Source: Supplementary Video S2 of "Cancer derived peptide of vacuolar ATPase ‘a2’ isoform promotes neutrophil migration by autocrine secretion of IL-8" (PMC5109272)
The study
A2NTD is the N-terminal domain of the a2 isoform of vacuolar ATPase, a peptide secreted by cancer cells. The authors treat neutrophils freshly isolated from the blood of healthy volunteers with recombinant a2NTD and test what it does to them.

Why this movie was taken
It is the treated condition in a set of three live-imaging movies; the others show neutrophils before treatment and neutrophils given PBS (vehicle control). Cells were plated on glass-bottom dishes coated with 0.2% gelatin and imaged after adding 1 μg/ml a2NTD. Single greyscale panel, labelled a2NTD; no fluorescent marker is mentioned. Olympus FV10i-LIV microscope, 600x, 1.8x zoom; no scale bar is visible in the first and last frames. The printed clock reads 0 ms in the first frame and 4 min 30 s in the last. The delay between adding a2NTD and clock zero is not stated, and it is unsure whether one field is shown throughout.

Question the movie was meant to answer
Does the shape or behaviour of neutrophils change after a2NTD is added, and if so, how?

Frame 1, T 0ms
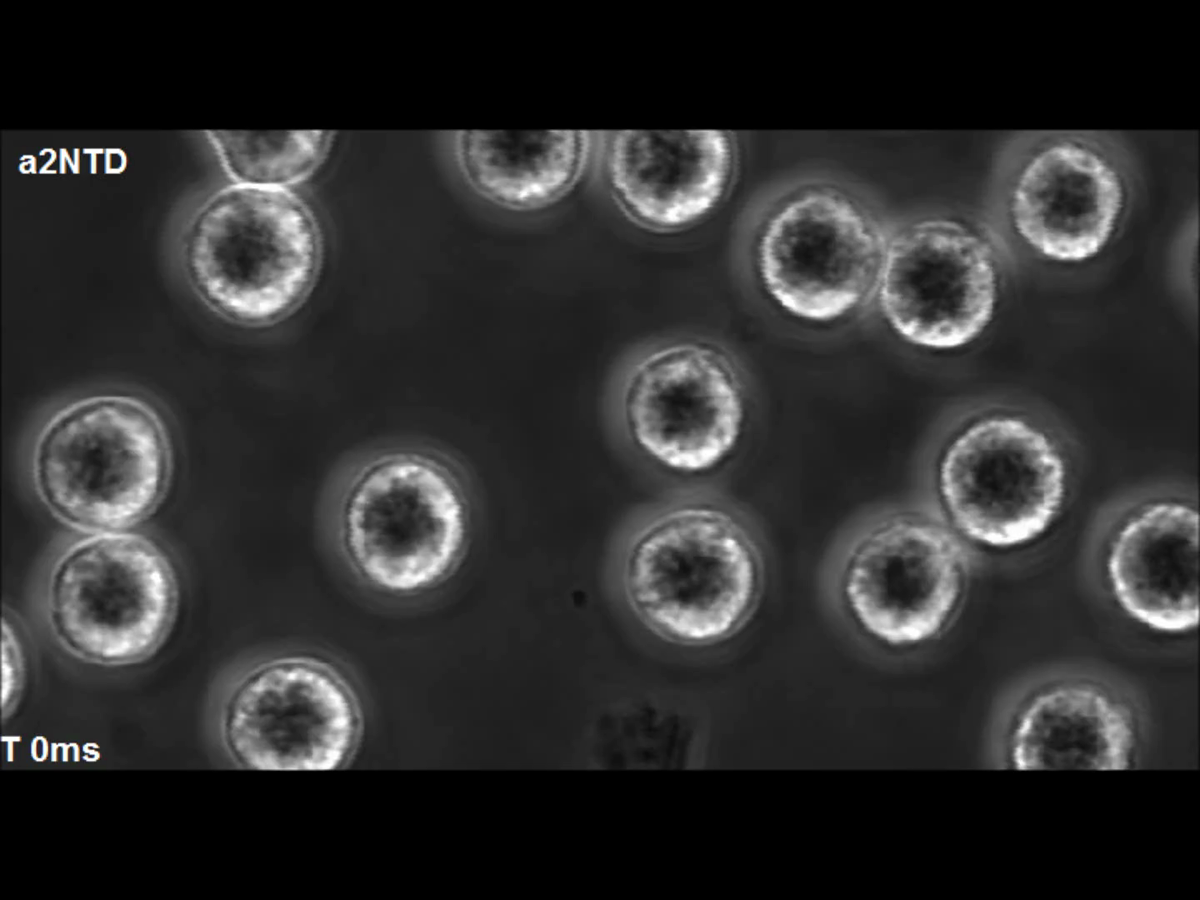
These are human neutrophils, short-lived white cells that patrol the blood and crawl into tissue when they sense danger. Each carries a lobed nucleus, a cytoplasm full of granules, and a contractile actin-myosin cortex under a folded membrane that holds spare surface. In resting neutrophils, cortical tension keeps the cell round. From other work, stimuli such as bacterial peptides or IL-8 act through surface receptors to activate PI3K and Rac, driving branched actin at one side while RhoA and myosin contract the other; integrins grip the surface. This polarisation takes seconds to minutes.

The experiment asks whether a2NTD, a tumour-secreted fragment of a proton-pump subunit, can trigger such a change. Its receptor on neutrophils isn't given here.

At clock zero the neutrophils look unpolarised. Nearly all are round, with granular interiors and no clear lamellipod or tail, and the strong halos in this unlabelled image suggest tall, poorly spread cells. Several touch in pairs, yet keep their rounded outlines, so contact alone has not made them spread. The cortex therefore probably still dominates over protrusion. Because a2NTD was already added at an unstated time, this is an early treated state, not a true untreated baseline, and one frame cannot show whether the cells are moving.

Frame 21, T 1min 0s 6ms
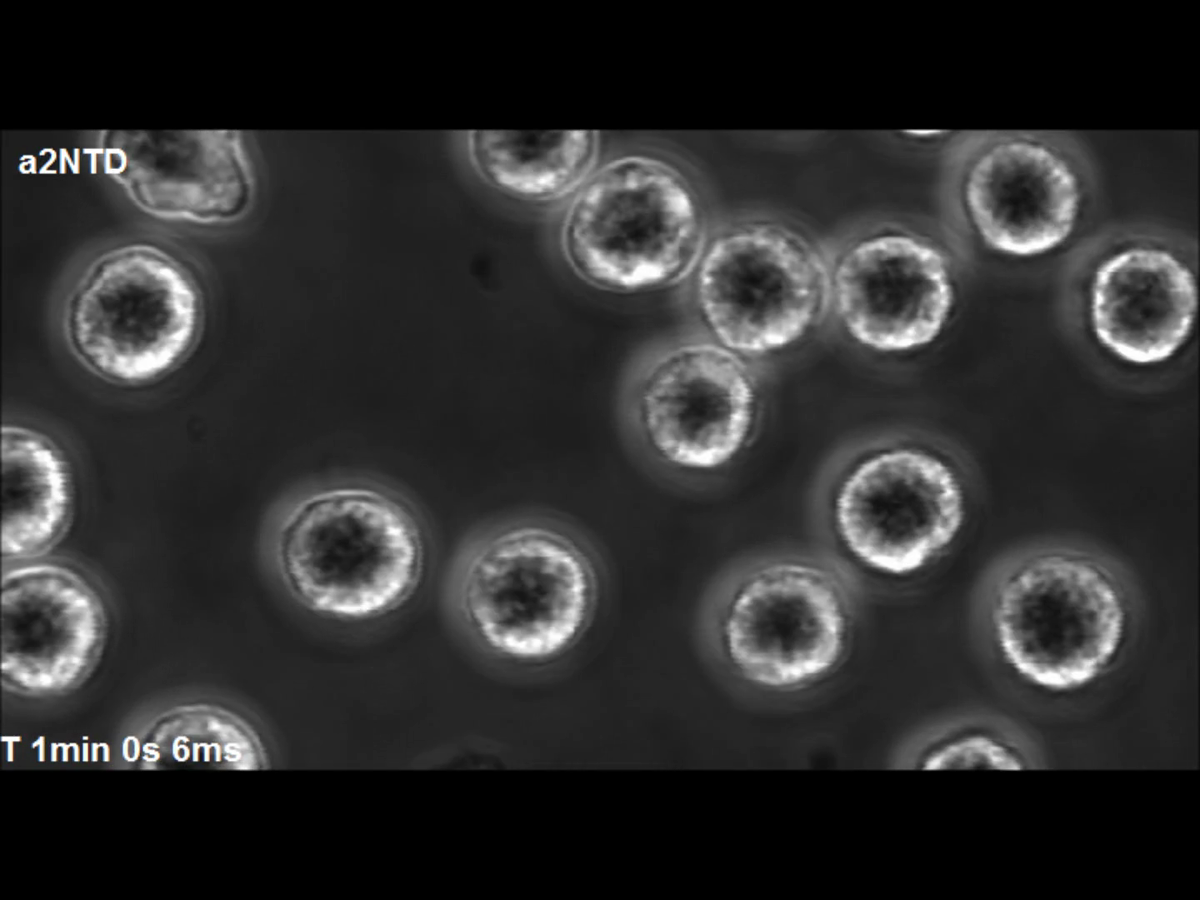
Most neutrophils are being carried along rather than crawling. They shift largely the same way, many by half to one and a half cell diameters in a minute, yet stay round and haloed with no lasting front or tail. Neutrophils can crawl that fast, but they would normally polarise to do it, so fluid flow past weakly attached cells is likelier. Stage drift may contribute, but it cannot explain why distances differ so much between cells. Untreated and PBS-treated neutrophils in the companion movies also drift while staying round, though more slowly (about 0.2 to 0.3 diameters a minute), so being carried is not itself a response to a2NTD.

The central neutrophil barely moves, so it probably grips the gelatin better. At about 30 s it carries a small pointed protrusion that is gone by one minute, perhaps a brief actin push or bleb that the cortex pulled back.

The clearest shape change is in the neutrophil at the upper-left edge, now lobed and less haloed, which suggests local cortical weakening and flattening. Its former partner has separated but remains round. With one cell deforming and most unchanged, no general effect of a2NTD is visible yet.

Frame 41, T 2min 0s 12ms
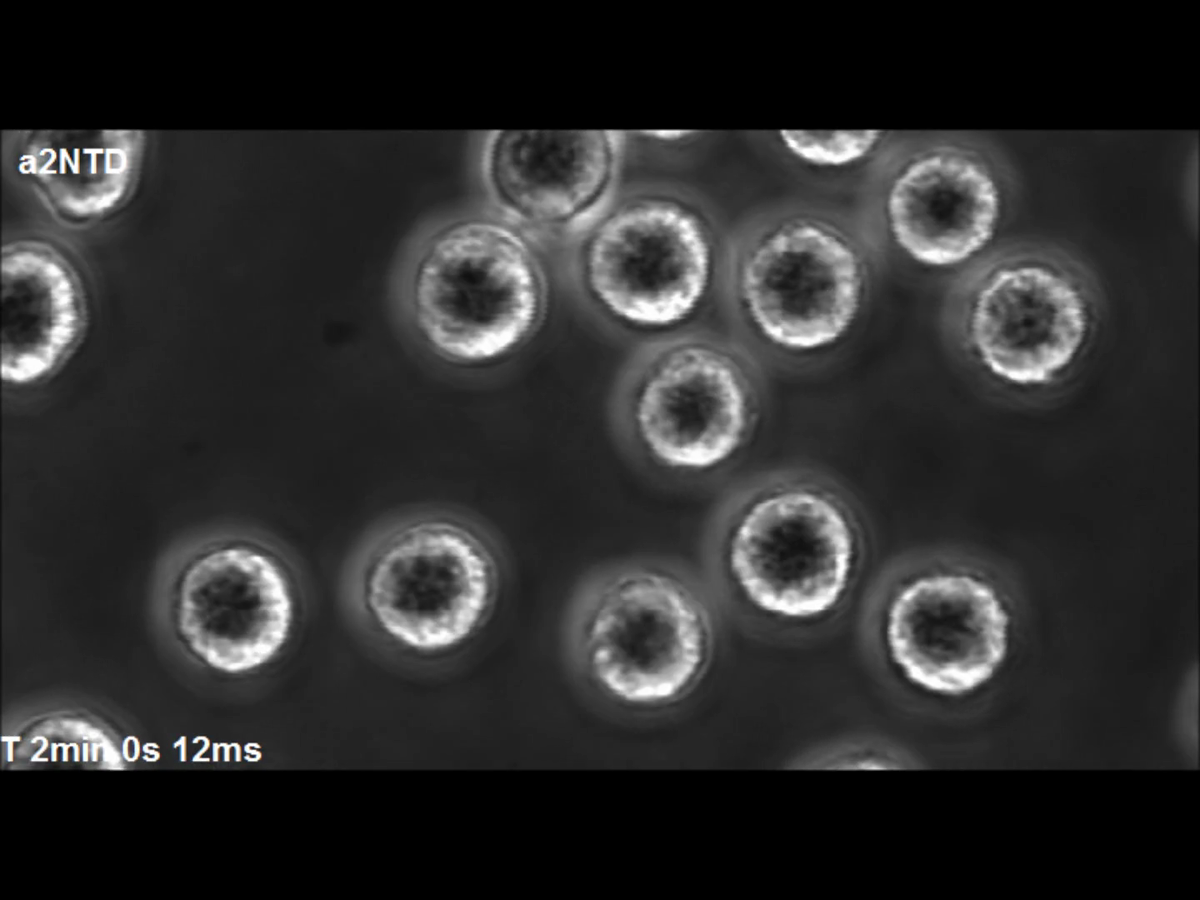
The neutrophils are still being carried rather than migrating. Most travel another two-thirds to one and a third cell diameters the same way as before, and none forms a lasting lamellipod or tail, so their cortical tension still appears to hold them round. The central neutrophil stays almost in place as neighbours move past. The one at the top edge also barely travels, so these two probably grip the gelatin better, which again argues against stage drift alone.

Adhesion between cells is equally weak: the touching group around the central neutrophil comes apart as its members move at different speeds, and none of them stretches or leaves a tether. The top neutrophil now looks less bright, with a clearer rim. It may be starting to flatten, though a small focus change could look the same.

The lobed neutrophil at the upper-left edge has become rounder, so its earlier deformation was at least partly reversible, not the start of steady spreading. By two minutes, the group shows no activation response to a2NTD.

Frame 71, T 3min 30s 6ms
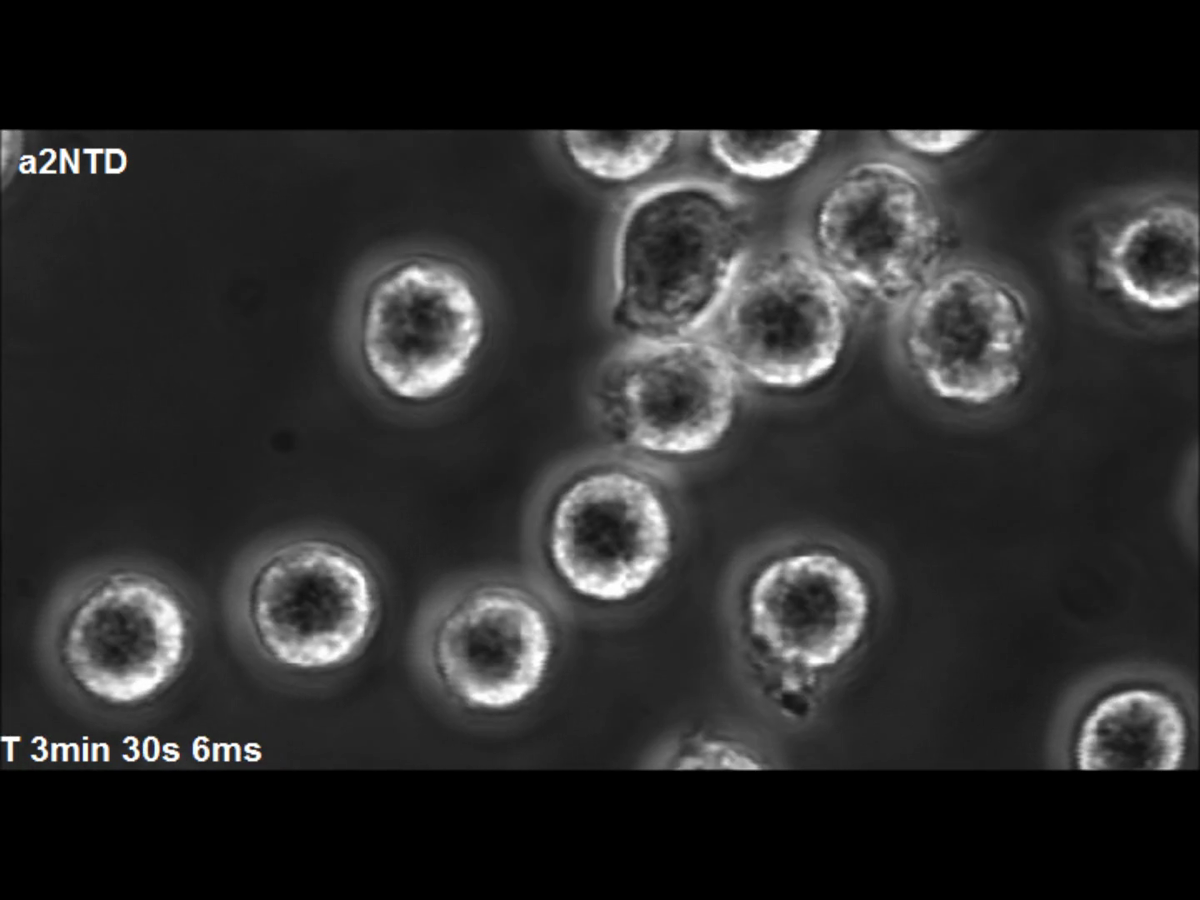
Several neutrophils are now activating: actin-driven protrusion is overcoming the cortical tension that kept them round. The top neutrophil leads, so its dimming at two minutes was probably the start of spreading rather than a focus change. It loses its halo as it flattens, throws out a ruffled edge, then elongates, moving about 1.3 cell diameters in 90 s against the general drift. This looks like crawling, which needs integrin grip as well as Rac-driven actin. A still-smooth neutrophil just ahead of it is displaced about as far the same way, probably pushed, though a local current could also carry it, so direction alone does not prove crawling.

The others follow mostly in the last 30 s. The central neutrophil and the one at the right edge show granular, ruffled protrusions, cells in the upper cluster become irregular, and an isolated lower cell extends a knobbly process, perhaps a bleb or tail. Their differing directions argue against passive flow deformation or one shared gradient, and the isolated cell shows contact isn't required.

The lower-left neutrophils remain round and drifting, so responsiveness varies. PBS-treated neutrophils on the same gelatin stay round for 38 min, so contact with the dish alone does not readily explain this activation.

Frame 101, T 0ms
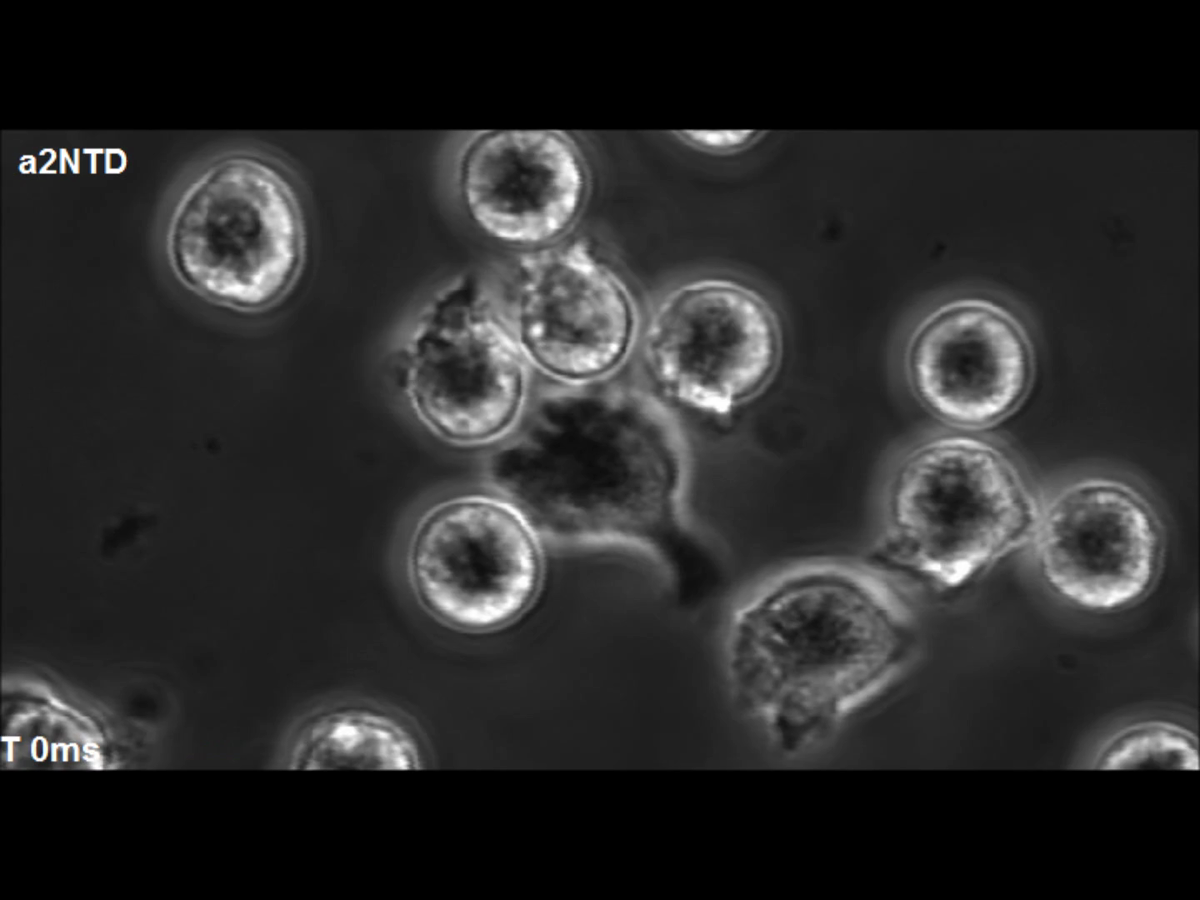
Neutrophil activation spreads through the first field until 4 min 30 s. The leading cell loses nearly all its halo as it flattens, then stretches to roughly two cell diameters, so actin protrusion and integrin grip are probably holding it against the gelatin. By 4 min 30 s, a formerly round lower-left cell and the lower-right cell have also grown ruffles, while others stay round, so cells respond at different times. The central neutrophil loses its first protrusion by 4 min and makes another on the opposite side, probably as Rac activity shifts without a stable polarity. The isolated cell's knobbly process gives way to broad ruffles, so it was probably not a tail.

The clock then restarts on a different arrangement of neutrophils, probably a new recording, so these cells cannot be traced back. One is widely spread, with a jagged broad side and a narrow, tail-like extension; another is flattened and several are ruffled, beside round cells. This zero is therefore not an unactivated baseline.

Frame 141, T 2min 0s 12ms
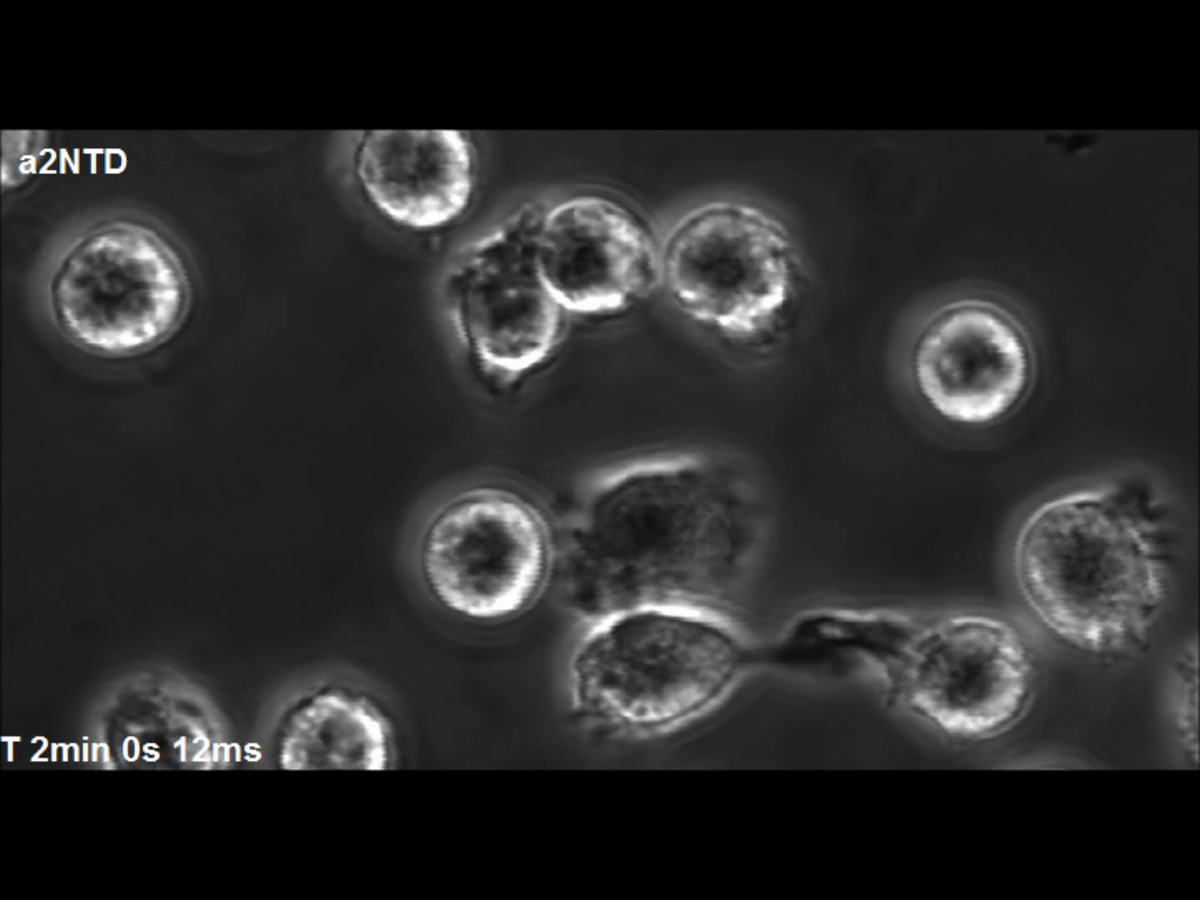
The central neutrophil repolarises through its own process. The narrow "tail" named in the last note lengthens and widens by 1 min while the body rounds up; by 1 min 30 s the body is shrinking beside a flat, granular sheet, and by 2 min the whole cell lies spread there. The extension therefore became the new front, probably as branched actin built it and rear myosin squeezed cytoplasm into it.

The flattened neutrophil below shows a more classical polarity, with a ruffled front moving over one cell diameter. Its rear thins into a stalk whose far end hardly moves, so that end is probably still held by integrins. A ruffled neighbour travels toward this stalk and now touches or overlaps it; fusion cannot be inferred.

Ruffles in the upper cluster keep changing sides, suggesting protrusion without settled polarity. Two round neutrophils nearly stay put, so these movements are not stage drift. Other round cells still drift, and responsiveness remains uneven.

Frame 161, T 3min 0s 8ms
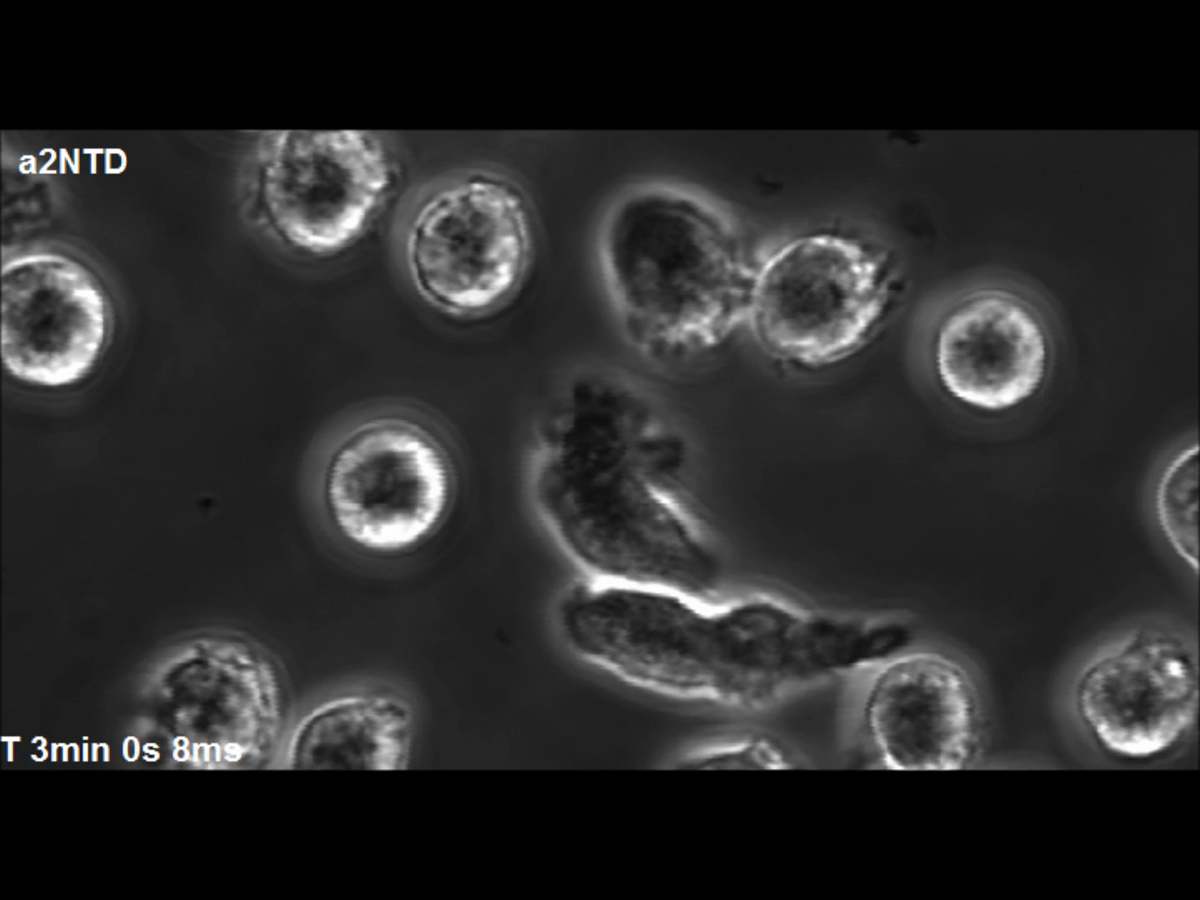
Both central neutrophils are rearranging their polarity. The spread cell gathers into an elongated form: by 2 min 30 s it builds a folded, ruffled front on the side away from its lower neighbour, and by 3 min it narrows behind that front, probably as Rac-driven actin concentrates there and myosin squeezes the trailing part. The lower neutrophil fills its own stalk with granular cytoplasm, becoming a flat cell nearly three round-cell diameters long while both ends stay roughly in place. The stalk I called a trailing rear was therefore not simply retracting; cytoplasm may have been squeezed into a rear that is still held, or a second front may be starting there. The neighbour touching it remains a separate cell, with no sign of fusion.

In the upper cluster, the middle cell flattens and its ruffles change sides. The left cell detaches and rounds up, while its right-hand partner withdraws a pointed process, so activation is reversible. The middle and right cells move against the drifting round cells, supporting active crawling. The central sheet had spread up to one nearly stationary round cell by 2 min; that cell then shifts away, still smooth and round, so contact alone isn't sufficient.

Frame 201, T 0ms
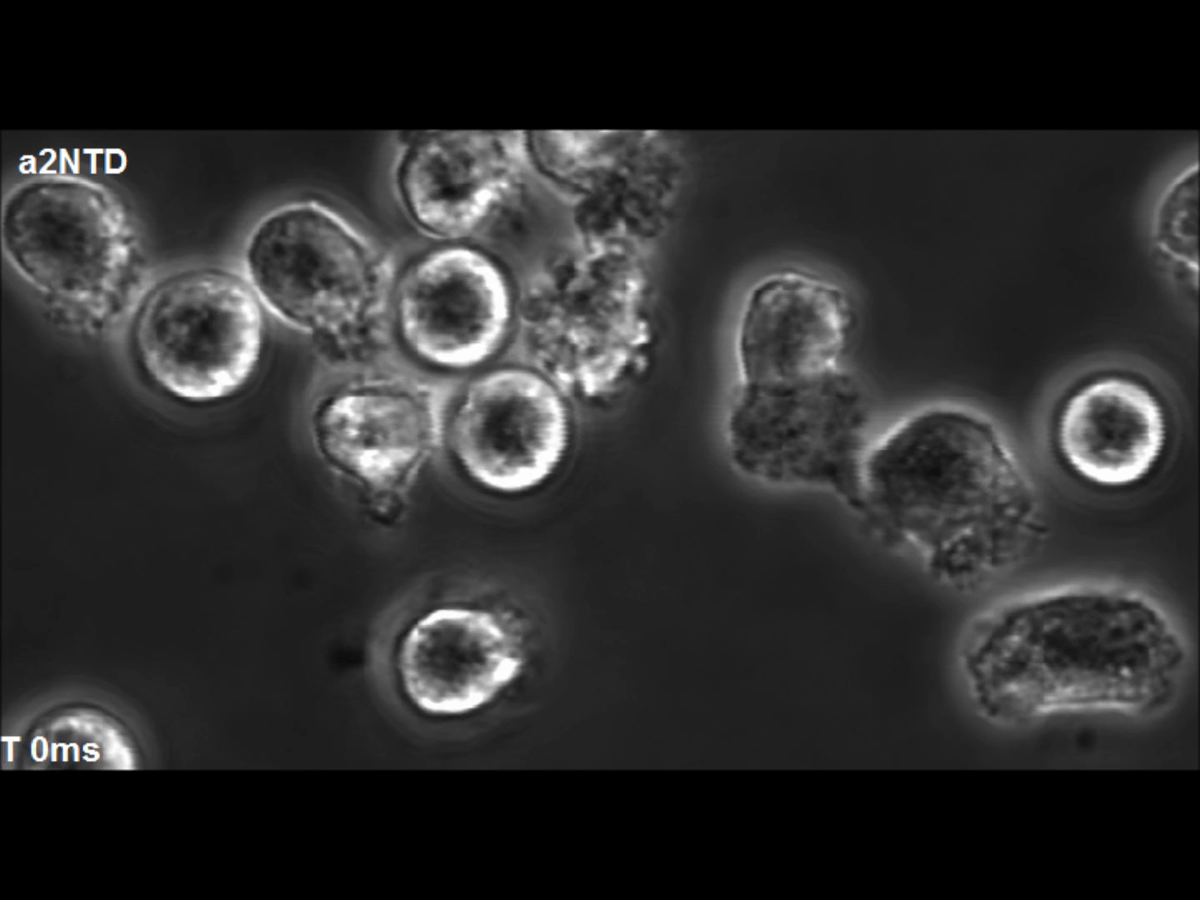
Central neutrophils pull against rears that don't let go. By 3 min 30 s the spread cell has a ruffled front and a narrow tail. Its tail tip then stays put while the ruffles swing round and, by 4 min 30 s, cover most of the rim. Integrins probably hold the tip while Rac activity fails to settle on one side. The lower neutrophil shortens to a spindle by 3 min 30 s, then leaves sideways with one tip still anchored, so its stalk was not becoming a front as I suggested.

The upper cluster's middle cell crawls into contact with the spread cell, then ruffles away from it. Its right-hand partner, which had withdrawn a process, flattens and ruffles again, so deactivation is reversible too.

The clock then restarts on a new arrangement, probably a third recording. Flattened, ruffled neutrophils again lie beside smooth round ones, even in contact, so uneven responsiveness recurs, but this is not an unactivated baseline.

